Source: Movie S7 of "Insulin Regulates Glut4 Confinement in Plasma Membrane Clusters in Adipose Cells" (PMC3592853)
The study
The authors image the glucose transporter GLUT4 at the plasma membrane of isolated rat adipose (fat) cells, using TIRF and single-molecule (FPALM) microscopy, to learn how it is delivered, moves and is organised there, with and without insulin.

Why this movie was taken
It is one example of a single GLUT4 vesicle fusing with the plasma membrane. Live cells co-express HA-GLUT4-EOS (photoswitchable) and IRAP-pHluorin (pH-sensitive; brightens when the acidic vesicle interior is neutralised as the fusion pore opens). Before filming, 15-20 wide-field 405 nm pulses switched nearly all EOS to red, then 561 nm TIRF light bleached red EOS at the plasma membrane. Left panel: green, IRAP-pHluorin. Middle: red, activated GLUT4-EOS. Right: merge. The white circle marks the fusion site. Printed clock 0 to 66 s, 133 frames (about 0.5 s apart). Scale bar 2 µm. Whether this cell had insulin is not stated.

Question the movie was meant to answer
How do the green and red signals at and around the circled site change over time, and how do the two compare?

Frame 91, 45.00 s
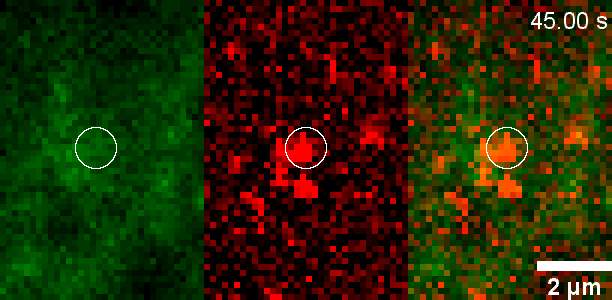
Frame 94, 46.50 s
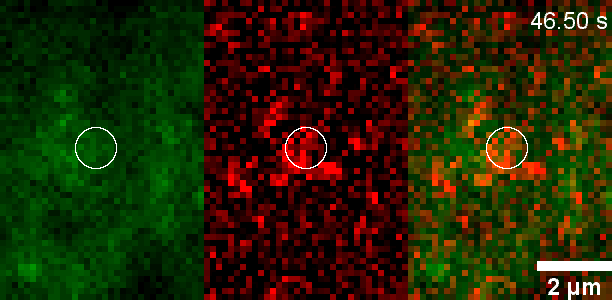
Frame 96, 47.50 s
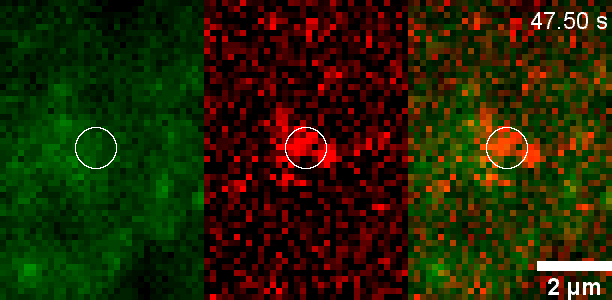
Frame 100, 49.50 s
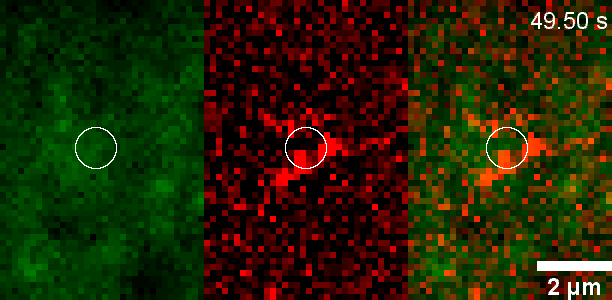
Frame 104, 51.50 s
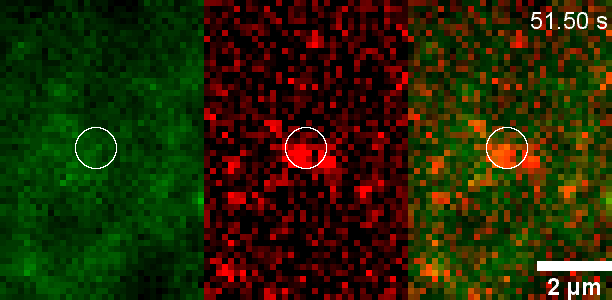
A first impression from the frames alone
GLUT4 spreads as arms and patches that repeatedly rejoin the site, not as a smooth halo. Seen: a lobe at 43 s, separate patches at 45-47 s, arms in roughly three directions at 49.0-49.5 s, two arms at 53.5 s, a tail at 54.5 s and a split at 55.0 s, with partial regathering between them. Freely diluting molecules would not regather within about a second. Inference: clusters moving along restricted paths, or a retained compartment extending and retracting tubules just below the membrane. The latter would make apparent dispersal partly an intracellular shape change. Few emitters, blinking and noise can also make spread look patchy.

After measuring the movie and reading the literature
GLUT4 arms are a few wandering bright spots
In the one dispersal event filmed, the red transporter signal does break into arms and patches that sometimes come back over the fusion site, but a handful of wandering bright spots, plus one spot that was there before fusion, is enough to produce this; tubules or guided paths are not needed, though they are not ruled out.

Two tests could not be run: surface HA labelling, and any depth or tubule marker. So a retained compartment below the membrane stays possible, and what follows rests on one event.

The first reader saw something real in that event. After the vesicle opens at frame 69, red GLUT4 does not form a smooth halo. In frames 83-113 the ring around the site is about 1.7 times as uneven as before, and the unevenness carries from frame to frame (lag-1 0.50 against about 0). Signal passes between core and ring (r = -0.44), with two large exchanges; from frame 100 to 101 the core doubles while the inner ring halves.

The likely cause is ordinary. At native resolution the arms break into spots. The south-west arm sits on a spot present from the first frames (+55±3). The north-west arm is an occasional spot at a weak site. The east arm is one spot followed from frame 91 to 100, after which it crosses the core, where its identity is lost.

The reader argued that freely diluting molecules would not regather within a second. That holds for many molecules, not for few. In a grid of simulations with matched noise and clipping, 5 of 72 free few-emitter settings reproduce all ten statistics within 2 SD; 0 of 24 smooth-halo settings do. The reader's own refuter is met, so arms and regathering do not demand tracks or tubules.

Several results pull the other way. Most free settings fail. The fits need bright units, delayed release and usually slower motion than the paper's 0.092 µm²/s; at that value prompt release fails, and delayed release is about 2 SD too spread. Two or more regatherings occur in only about a quarter of matching runs. Brief trapping fits equally well at the paper's value (3 of 16 settings). The south-west spot also brightens after fusion more than free walkers usually give (3-13% of runs), but loses the gain within seconds, so capture there is only a hint. Saturation prevents counting molecules.

The green partner widens steadily, consistent with about 0.15 µm²/s on the printed clock. The retention movie S8 keeps a compact spot but is not a clean control, because passing spots make it patchy in one window. In S3 one labelled molecule revisits places.

The source paper already carries the essence: Figure 6a circles individual GLUT4 spots leaving this site and Figure 4 shows joining and leaving at clusters. The figure's time axis and the movie clock disagree, so seconds are tentative.

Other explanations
(1) Same walkers with brief trapping at the SW spot and core. 3 of 16 trap settings match all ten statistics; the best (5 units, a=1.8 px², the paper's D) scores as well as the best free model (chi2 4.1 vs 4.5), and does so without lowering D. The SW gain is likelier with trapping (16-23%) than without (3-13%). Earlier long-lived traps with dimmer emitters failed (0.17 or fewer regather events). I cannot separate this from pure free walking; it is a variant inside the 0.75.
(2) Walkers caged in a domain of about 1 µm: 0 of 8 settings match, mainly because signal does not fall enough, though regathering fits (1.6 events). About 0.08; few settings tried.
(3) Retained compartment extending tubules. FOR: bridges between spots, persistence near the site, no surface label. AGAINST: spots separate, one tracks as a point, bridges come free at a spot sigma of about 1.1 px. Not simulated and not excluded. About 0.10.
(4) Clusters guided on fixed tracks. AGAINST: moving angular memory is gone in about 1.5 s; long raw memory exists before fusion too, from the static SW spot. Not simulated. About 0.05.
(5) Noise, drift or repeated frames: excluded by pre-fusion windows, the steady SW spot and no duplicates.
(6) Smooth halo of many molecules: 0 of 24 settings. About 0.02.

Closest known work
Nearest: PMC3592853 (source, passages and Figs 4 and 6 opened): same event read as individual GLUT4 molecules leaving, with random walk and capture at clusters. Left over: returns over the core and the SW spot's precedence, both expected from that picture. PMC5525284 (opened): models TfR and Langerin fusion as exponential release from the vesicle plus membrane diffusion, in 16 sequences; same release-then-diffuse scheme, but another cargo and continuous intensity rather than few emitters. PMC10600063 (review, passages opened): retention versus release, clusters versus monomers; no arms or regathering in what I read. PMC3423385 (search abstract only): fusion sites near microtubules.

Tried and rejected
Tracker MSDs: identity swaps when spots cross the core (East after frame 101, SW after 91), so they were not used as D. Fixed tracks: raw angular autocorrelation 0.35-0.47 to lag 15 is matched by about 0.6 before fusion. Hand-tuned simulations: early dim-emitter versions underestimated patchiness and regathering; replaced by the grid in a check, which has only 6-10 runs per setting, so its SDs are rough. SW capture test is suggestive only. Emitter counting by steps: impossible, saturated. Green fits fail from frame 94 and drift in amplitude from 91; not used.

